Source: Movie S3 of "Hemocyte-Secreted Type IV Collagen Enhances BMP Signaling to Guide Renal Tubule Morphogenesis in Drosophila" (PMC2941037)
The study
The authors study how the renal (Malpighian) tubules of the Drosophila embryo take up their shape and position in the body cavity, using mutants, tissue-specific gene expression and live imaging. The anterior tubules bend back on themselves; the apex of the bend is called the kink region.

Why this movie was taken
To look at the behaviour of tubule cells, particularly around the kink, at high resolution. The embryo is cutBGal4, UASmoesinGFP, with no mutation described: the tubule driver expresses moesin-GFP (green), a fusion to an actin-binding protein commonly used to show the actin-rich cell cortex and any protrusions. There is one panel and one colour, in lateral perspective, from stage 13 to 16. The paper used a laser scanning confocal microscope for live imaging. The basal side of the cells is the outer surface of the tubule. Frame interval, total time and scale are not given; the orientation of this movie is not stated.

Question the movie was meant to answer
What protrusions, if any, do tubule cells make at their basal surface, of what kind, and in which cells?

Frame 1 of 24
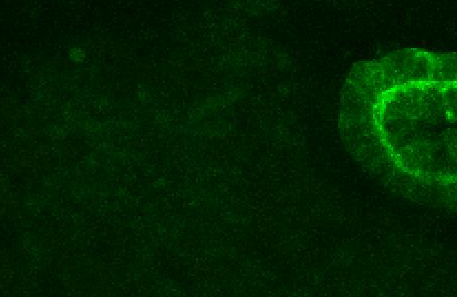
The Malpighian tubules are the fly's excretory organ: blind-ended, single-layered epithelial tubes whose apical surfaces line a narrow lumen and whose basal surfaces face the body cavity. From other work, they grow out from the hindgut, then lengthen between stages 13 and 16 mainly by cell rearrangement, while the anterior pair bends and advances forward with the kink ahead. That advance could be passive, with the tube pushed from behind as it elongates, or the cells could also crawl using actin-driven basal protrusions. Moesin-GFP, made in the tubule cells, tests this by marking cortical actin and any filopodia or lamellipodia.

Here the tubule is already bent sharply. Its strongest moesin signal follows a U-shaped line, resolved into two strands near the apex of the bend, which is probably the paired actin-rich apical membranes flanking a thin lumen. Cells lie on both sides: an outer-curve layer facing unlabelled tissue, and an inner-curve layer packed inside the turn. The cells are thus clearly polarized, with much weaker cortical actin basally. The outer basal surface is gently scalloped, cell by cell, and shows no clear protrusion yet, although fine or faint ones could escape detection in a single optical view.

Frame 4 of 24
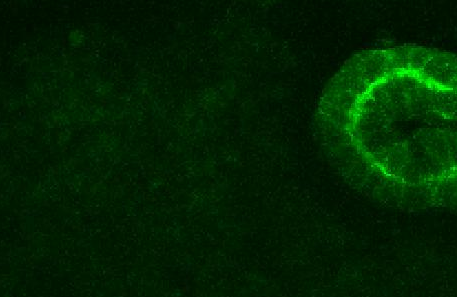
The kink is advancing into the body cavity as an intact bend. Its leading basal surface moves forward in every interval, by two equal steps and then a shorter one, and the apical moesin line follows closely, so the epithelium at the front keeps roughly the same thickness. A faint spot in the tissue ahead shifts sideways but hardly along the line of travel, suggesting that the tubule really moves relative to its surroundings.

The shoulder of the outer curve becomes rounder, while the apical line of one limb turns inward behind the bend. Cells probably slide and change shape as the loop is reshaped, although movement through the focal plane could contribute. A cell outlined by strong cortical moesin on the outer curve is no longer distinct, perhaps for either reason.

The leading basal edge remains smooth, without a clear filopodium or lamellipodium. Pushing from behind could explain this advance, but faint protrusions or ones outside this plane are not excluded.

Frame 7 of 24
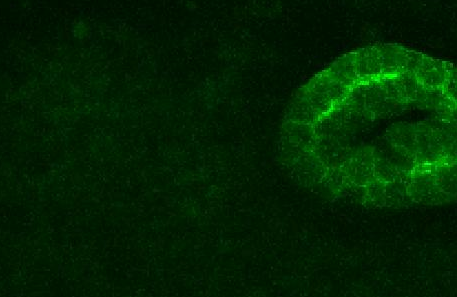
The kink keeps travelling as a coherent epithelium, with steps that vary but are on average longer than before, so the slowing noted earlier has not continued. The faint spot ahead does not move with it, again indicating real movement through the surrounding tissue. The bend becomes lopsided: its rounded shoulder flattens into a slanting outer face, while a dark cleft between the inner-curve cells lengthens. This cleft is probably the basal space between the two limbs.

The continuous apical moesin line breaks up within one interval along the front and one limb, where weaker cell outlines replace it, while the other limb keeps a strong line. This patchy change more likely means that the bend is tilting or rolling, so the optical section passes beside the lumen, than that cells have lost apical actin.

For two frames a broad, dim lobe extends ahead of the sharply outlined cells at the kink; by the last frame cell outlines reach nearly to the front. The lobe is probably the tilted, out-of-focus front of the kink cells themselves, though a broad basal protrusion cannot be ruled out. No distinct filopodium resolves beyond it, and crawling remains open.

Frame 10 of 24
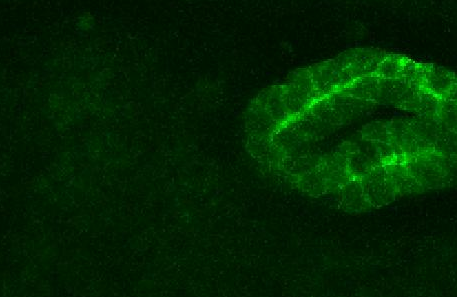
The kink keeps pushing forward at an almost constant pace and narrows into a longer, flatter loop, while the faint spot ahead barely shifts and, if anything, moves slightly the opposite way. The basal cleft between the limbs stretches toward the front into a slanting slit, so the inner-curve cells are being carried forward and realigned as the limbs come to lie more nearly parallel.

The apical moesin line becomes continuous again along most of one limb and straightens, supporting the earlier view that its break-up came from tilt rather than actin loss. The other limb remains patchy, so its lumen probably still runs partly out of plane.

Individual outer cells now bulge basally, with notches between neighbours near the front and rounded cells on the trailing limb. This may reflect cells shifting position or rounding, though a changed section could also reveal it. These bulges are blunt and cell-sized; I see no convincing filopodium or lamellipodium at the kink, leaving active crawling unresolved.

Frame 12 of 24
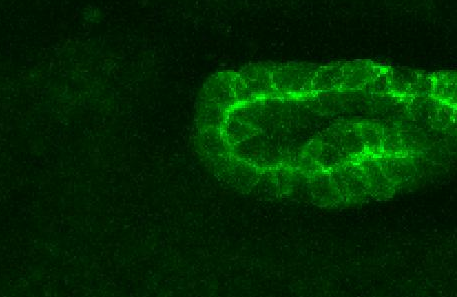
The kink surges forward, its steps now more than twice as long as in the preceding intervals, the second slightly shorter. Cells farther back on the trailing limb move only about half as far, so the loop stretches behind the front, while the faint spot ahead drifts a little the other way. The loop also swings into line with its path: the slanting limb levels out and the nose becomes blunter, so part of this surge may be the bend pivoting rather than travelling faster. A shoulder cell and the notch behind it stay at roughly the same distance from the tip, suggesting that the same cells remain at the kink rather than rolling around it.

The apical moesin line now runs continuously around the bend into both limbs, further evidence that its earlier break-up came from tilt. Outer cells show clear lateral cortices. Inside the turn, a wedge-shaped cell narrows from the apical line toward its basal end, as expected where the basal side is compressed, though a pointed basal extension is possible.

The leading basal surface remains dim and smooth, without a resolved filopodium or lamellipodium, so crawling is neither shown nor excluded.

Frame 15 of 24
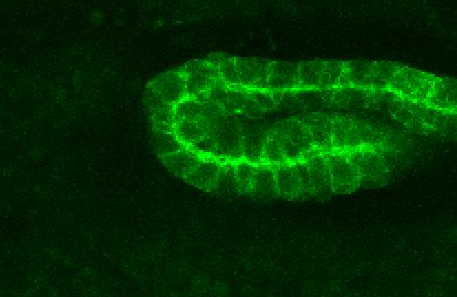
The kink keeps advancing as a continuous epithelium, in two moderate steps and then a longer one, while the faint spot ahead hardly moves. A faint streak beside the outer limb, briefly touching it, slips backward as the kink goes forward, so it probably belongs to surrounding tissue rather than being a protrusion.

The limb that was patchy now has a strong, unbroken apical moesin line, with lateral cortices extending into both cell layers, so its lumen probably lies in this plane. Early in the interval, inner-curve cells are distinctly pointed: the wedge-shaped cell persists beside similar neighbours, and just behind the bend a tapering, moesin-rich process runs from the apical line to the basal cleft. By the next frame the process is gone and the cells are rounder. It could be a lateral cortex caught edge-on or a short-lived basal extension; one frame cannot decide. The inner cells then fill more of the loop, leaving a narrow cleft.

The apical line becomes stepped at one shoulder, where a blunt bulge appears, and the nose turns angular there. This suggests uneven bending or local rearrangement, but the leading outer surface still shows no resolved filopodium or lamellipodium.

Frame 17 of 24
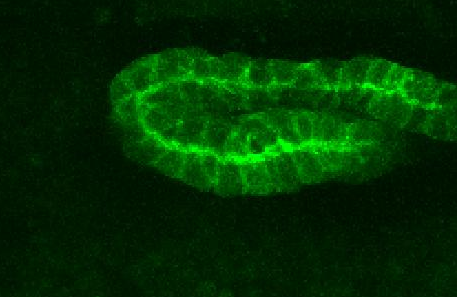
The kink makes a long forward step and then a shorter one, while the faint spot ahead again drifts slightly the other way. A dark pocket beside the trailing limb's apical line and the rounded inner-curve cell around it travel forward with the tip over the second step, so the inner cells are carried along with the bend. The pocket could be a widened bit of lumen, a vacuole or a gap between cells; this view cannot tell.

The stepped apical line at the shoulder smooths into an even arc, and the angular nose becomes round, so that distortion was temporary. A new step appears in the trailing limb's apical line near the pocket, which suggests that cells there are shifting unevenly, though tilt could contribute. Two outer cells briefly bulge on that limb, then flatten.

Lateral cortices reach the basal surface at the front, but no filopodium or lamellipodium resolves beyond it. The lower part of the nose is blurred, so protrusions there could be missed.

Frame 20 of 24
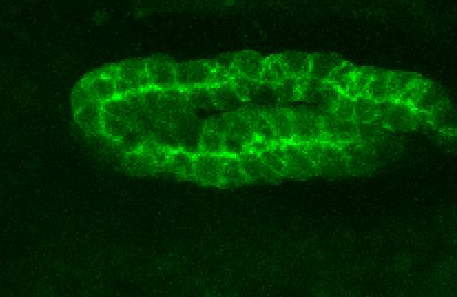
The kink keeps pushing forward, but its steps shorten over the interval, while the faint spot ahead barely moves. The loop becomes slightly narrower and longer. The basal cleft and the dark pocket between the inner cells travel forward too, the pocket less than the tip, so the tissue behind the front is probably stretching or sliding relative to it. A notch between outer cells, in contrast, keeps its distance from the tip, so the cells at the front travel together.

A small, strongly outlined cell appears wedged between outer neighbours on the trailing limb, tapering basally. Inside the turn, a rounded cell becomes triangular for one frame, with a moesin-rich point toward the cleft, then blunt again. Both suit cells squeezing past each other, as known tubule rearrangement requires, but no neighbour exchange is followed through. The point could equally be a brief basal protrusion; a single frame cannot tell.

By the end, the apical line breaks up midway along one limb and just behind the bend, exposing rounded cell outlines; renewed tilt or local rearrangement could explain this. Cortices at the nose are sharper, yet no filopodium or lamellipodium resolves beyond its outer basal surface.

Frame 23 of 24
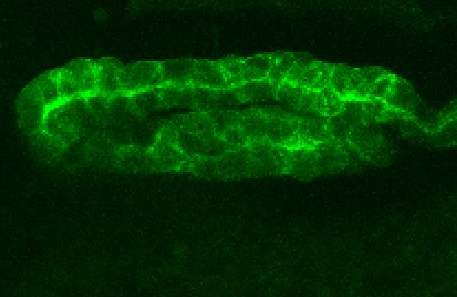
The whole loop is now moving into the body cavity, not just lengthening at its front. The kink advances in three slightly shortening steps past a nearly stationary faint spot, while the rounded rear shoulder of the outer limb follows more slowly. The loop therefore stretches as it translates, which either pushing from behind or traction at the front could produce. A narrow labelled strand emerges behind this shoulder, perhaps a thinner proximal part of the tubule, though its identity is unclear.

A bulging pair of outer cells keeps its distance from the tip, further evidence that the same cells stay at the kink. The basal cleft also extends forward nearly as fast as the tip.

Apical moesin stays strong along one limb but stops partway around the bend. In the other limb it first becomes scalloped, then fragments around large rounded cell profiles. Tilt is likely, with rearrangement possible.

The leading basal surface stays dim and smooth, without a resolved filopodium or lamellipodium, so crawling remains untested by this view.

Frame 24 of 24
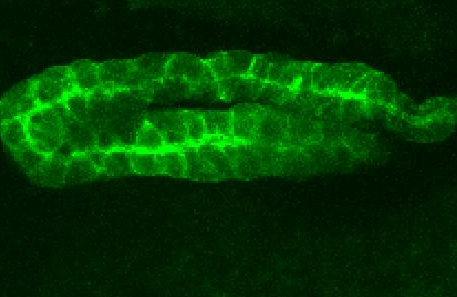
The kink makes one more forward step and reaches the edge of the view. The rear shoulder follows about as far as the apical line at the bend moves, so the loop now mostly translates rather than stretches. The strand behind it is revealed as a short tube with two cell layers around a central moesin line, so it is a narrow stretch of tubule continuous with the outer limb. Whether it is the proximal part leading to the ureter or the distal part is not shown, since neither a ureter nor a tip cell is identified.

Apical moesin again wraps the bend and runs strongly along the limb that looked fragmented. Such recovery within one interval fits a shifted plane better than actin reassembly. A large rounded inner cell sits in the bend, while a moesin-rich lateral cortex runs between the leading cells toward the front.

Farther back, an inner-curve cell is triangular, broad apically with a moesin-rich point toward the basal cleft. It could be a wedged, rearranging cell or a small basal protrusion; one frame cannot decide.

With the foremost margin cut off, this frame cannot exclude protrusions at the tip. None resolves along the visible outer surface, so crawling remains untested.

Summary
The anterior Malpighian tubule is a single-layered epithelial tube, bent back on itself. Moesin-GFP is strongest along a line between two cell layers, probably the paired apical membranes beside a thin lumen, and weaker basally. The tubule is already bent at frame 1. Over frames 1–24 the kink advances through the body cavity until it reaches the edge of the view. It moves slowly for the first nine intervals, makes its two longest steps over frames 10–12 as the loop swings straight, then goes on at about one and a half times the early pace. No clock is available, so real speeds cannot be given. A faint spot ahead moves mostly sideways early on, then slightly against the kink, so the advance is largely real movement through surrounding tissue.

The broad bend of frame 7 becomes a longer, narrower loop by frames 15–20, its limbs nearly parallel beside a thin basal cleft. By frames 23–24 the rear shoulder follows, exposing a thinner tube whose identity, proximal or distal, is not shown. The epithelium stays continuous throughout. Breaks in the apical line (frames 5–7, 20 and 21–23) were followed by recovery, which suggests tilt more than actin loss. Rearrangement, known from other work to lengthen tubules [PMC4251826], is suggested by changing cell shapes but not followed.

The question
The movie answers this only partly. I see no distinct filopodium or lamellipodium on the outer basal surface, at the kink or along the limbs; frames 15 and 20 show this best. A broad, dim lobe ahead of the kink cells at frames 5–6 is probably their own out-of-focus front. Outer cells make blunt, cell-sized bulges (frames 10, 15, 16 and 21–23), which look like cell rounding. The pointed candidates are all inner-curve cells facing the cleft: wedge-shaped cells at frames 12–13, a tapering moesin-rich process at frame 13, and triangular cells with moesin-rich points at frames 19 and 24. These could be wedged cells or lateral cortices seen edge-on. The process and the frame-19 point each last a single frame. Stages 13–16 take about five to six hours [PMC4251826], so if the movie spans them its frames are probably more than ten minutes apart, too far to follow fast protrusions. The kink's basal margin is dim and often blurred, and is cut off at frame 24. Short, thin or out-of-plane protrusions remain possible; crawling is neither shown nor excluded.

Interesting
The same cells seem to stay at the kink. Outer-cell notches kept nearly the same distance from the tip over frames 8–12 and again over 17–23, so the front is probably a stable group of cells rather than a bend rolling along the tube. Fairly sure over these spans. Photoconversion has shown such stability in control tubules, lost when the tip cell is ablated [PMC3898071]; combining it with this moesin view would show whether the stable cells make the protrusions.

Inner-curve cells form moesin-rich points toward the basal cleft (frames 13, 19 and 24). They may be intercalating, or probing the opposite limb. Low confidence. Mosaic membrane labelling with fast, three-dimensional imaging would separate these.

The loop first lengthens and narrows, then its rear shoulder also moves forward (frames 20–24). Force may pass along the tube, by pushing from behind or by traction at the front. In other work, forward movement combines cell rearrangement with the kink's response to Dpp, while distal tip cells anchor the tube to muscles and oppose it [PMC3898071]. The motion is fairly certain, its cause here unknown. Laser cuts behind the kink should stop a pushed tip but not necessarily a pulling one; blocking Rac only in kink cells would test traction.

